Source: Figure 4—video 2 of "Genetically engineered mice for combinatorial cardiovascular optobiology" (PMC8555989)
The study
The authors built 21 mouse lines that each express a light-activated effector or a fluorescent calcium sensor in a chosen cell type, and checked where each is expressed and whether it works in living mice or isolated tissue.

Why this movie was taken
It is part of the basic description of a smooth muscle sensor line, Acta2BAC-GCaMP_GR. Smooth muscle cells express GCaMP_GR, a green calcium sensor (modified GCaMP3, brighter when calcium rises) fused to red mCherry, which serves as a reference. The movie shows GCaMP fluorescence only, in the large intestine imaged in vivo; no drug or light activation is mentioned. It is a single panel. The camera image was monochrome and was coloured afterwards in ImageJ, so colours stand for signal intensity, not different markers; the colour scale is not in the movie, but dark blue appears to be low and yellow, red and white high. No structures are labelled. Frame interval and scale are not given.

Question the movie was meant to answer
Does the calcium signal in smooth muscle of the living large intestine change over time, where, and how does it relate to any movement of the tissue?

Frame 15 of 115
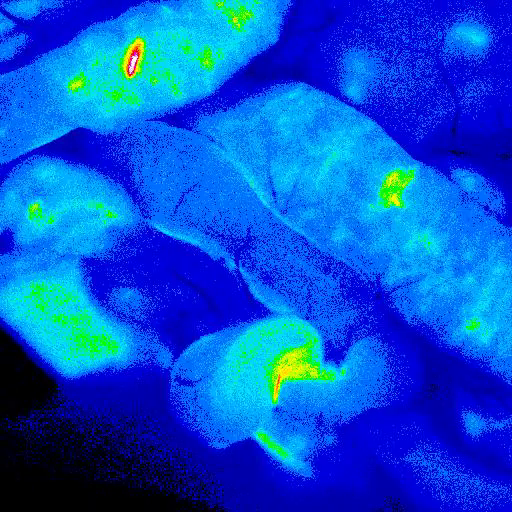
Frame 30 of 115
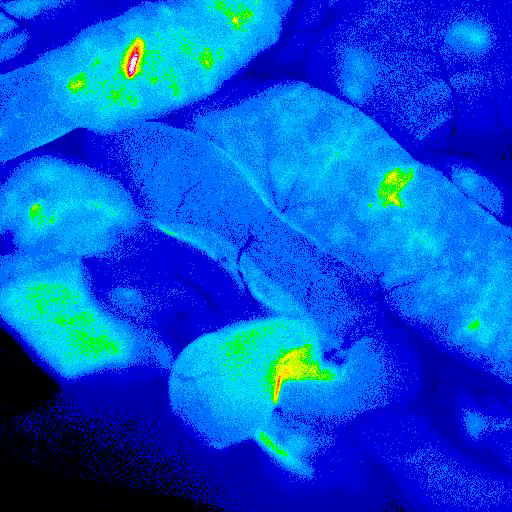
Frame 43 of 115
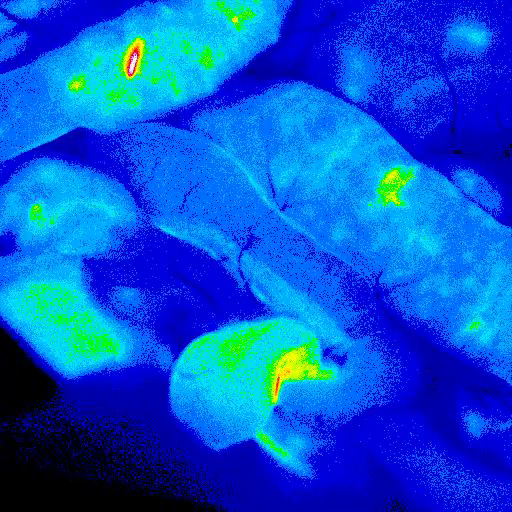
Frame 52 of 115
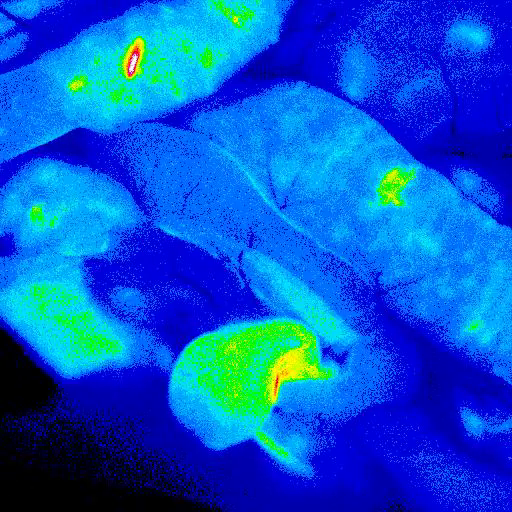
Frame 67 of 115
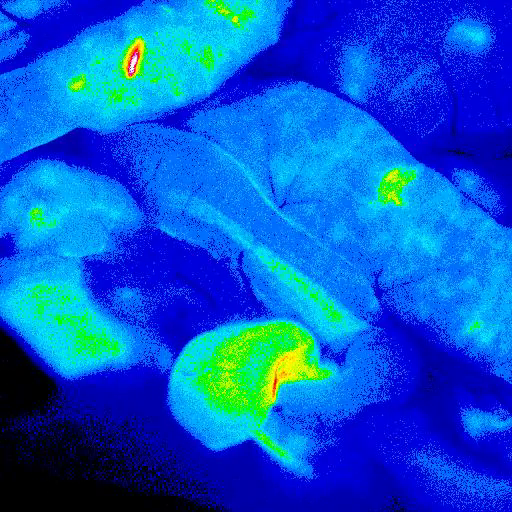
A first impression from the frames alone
Activity reverses direction along the segment, suggesting a turning or re-entrant path. Frames: the lower margin brightens first toward the end farther from the bent loop and then nearer it. The active band then moves inward and strengthens in the near half (about 43-67). Mid-wall of the far half lights up later (about 62-91), while the near half fades. Put together, activity runs one way along the margin, crosses the wall, and returns the other way in mid-wall. Inference: a turning wavefront, partial re-entry, a helical path, or two independent events could do this. The notes describe the parts but not the reversal. One pass is visible, so rotation is not shown, and some wall roll is present.

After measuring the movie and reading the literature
Gut calcium wave stalls, then doubles back
In one recorded wave in the large intestine of a living mouse, calcium activity creeping across the muscle wall faded in one half of a segment, carried on in the other half, and then spread back along a narrow strip into the half where it had faded.

This is one wave, in one gut segment, in one movie. No second pass and no red reference channel can be checked, so cause and repeatability are untested.

Calcium first rises in a thin strip along the lower margin of the segment between two brighter loops, at frames 11-16. The first reader thought this strip lights from one end to the other. In the half farther from the bent loop it does not: its axial slope cannot be told from zero, although the same measurement recovers slopes planted in synthetic data. Only the end beside the bent loop lags.

The band then creeps across the wall. At the branching vessel it takes about 1.7 frames per pixel. Toward the bent loop it strengthens. In the far half it fades between about frames 42 and 57. The delay across this stall is about 60 frames at its outer end and shrinks smoothly to 6-8 frames beyond the vessel (raw); corrected, 57 to about 9-12.

At about frames 54-57 a thin tongue leaves the vessel-side end of the surviving band and runs into the silent half, reaching its far part by about frame 69. At 24 pixels from the margin, 15 of 15 columns activate late and in order away from the vessel, with or without motion correction, though neighbouring columns overlap. The strip at the edge of the stall shows two peaks in 7 of 15 columns raw and 11 of 15 corrected at 15 pixels, against a 5% rate set in quiet tissue.

Several results limit this. The reversed order is gone at 36 pixels, and at 30 in corrected data, so it holds for a strip and not the whole mid-wall. Double peaks at 21 pixels mostly vanish on correction. Correction also removes the transverse slope in the near mid-wall, where the tracker may follow the band itself. Surface features move 5-9 pixels, perhaps 12-16; the band travels roughly 40-60.

The best reading is a broken wave that turns round the end of a stalled stretch. Block, and spread along longitudinal fibres, are inferences. Rotation is not shown, and a printed panel with the next wave along the whole margin argues against a local rotor.

The paper reports a longitudinal-muscle wave coupled to contraction and prints its stages, without the stall or reversal. Re-entrant gut waves are known from electrode maps, and an older study of this muscle could not be opened. Longer two-colour recordings in several animals would decide it.

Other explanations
(a) Two events that only look joined, about 15%. For: a jump of 47-60 frames in the outer far half, and no axial order at 36 px, so a separate deep or circular-muscle source could add to the late far-half activity. Against: the late strip grows from the surviving band and the jump narrows gradually toward the vessel.
(b) Wall rolling or focus change as the main cause, about 10%. For: 5-9 px of movement, up to 12-16 px by the denser tracker, and some measures change on correction. Against: the band crosses a surface vessel and travels farther than it; the reversed order at 18-24 px survives correction. The paper says mCherry stayed constant but shows no data.
(c) Sustained rotation inside the visible wall, under 5%. No circuit closes; the panel at 9.85 s shows the next wave lying along the whole margin.
(d) A wave travelling round the hidden side of the tube, about 5%, untested.
(e) The faint, nearly simultaneous brightening of the upper near half (axial slope 0.032 [-0.007, 0.066]) may be circular muscle or scattered light. It does not explain the tongue but may mix with it.

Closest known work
Nearest opened: PMC5775268, review of gut slow-wave abnormalities. It defines functional re-entry round a conduction block, re-entry round the gut circumference and collision, citing Lammers 2012 (rat small intestine) and Angeli 2013 (pig). Same: broken and turning fronts in gut. Differs: electrical maps, stomach and small intestine, sustained circuits. Left as new: one partial turn-back seen in smooth muscle calcium in mouse large intestine in vivo.
PMC7806270 (opened at passages): Ca2+ waves in mouse colon pacemaker cells at about 15 per min that pace muscle, with variable activation sequence; isolated tissue; no turning front in the passages read.
PMC11458798 (opened at passages): embryonic mouse gut waves, quick round the circumference and slow along it, opposite to this movie's slow transverse limb.
Not opened: PMC3781238 (Angeli 2013, unavailable). Hennig 2002 on Ca2+ waves in mouse large-intestine longitudinal muscle is recalled as the likeliest close match; a title search did not return it and a guessed id failed. It could make this finding already known.

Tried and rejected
Sweep along the far-half margin: not found, with a synthetic-wave positive control. Tissue motion as the whole explanation: reversal at 18-24 px survives warping, though the warp is unreliable in the near half and removes the transverse slope there. Reversal through the whole mid-wall: rejected, no order at 36 px. Double peaks at 21 px: mostly lost on correction (7/15 to 1/15). Template matching to frame 4 scored below 0.5 at the branching vessel for most late frames, so chained tracking was used. No phase-singularity count: with one pass, phase is undefined. Frame interval not recovered, so no physical speeds are given.

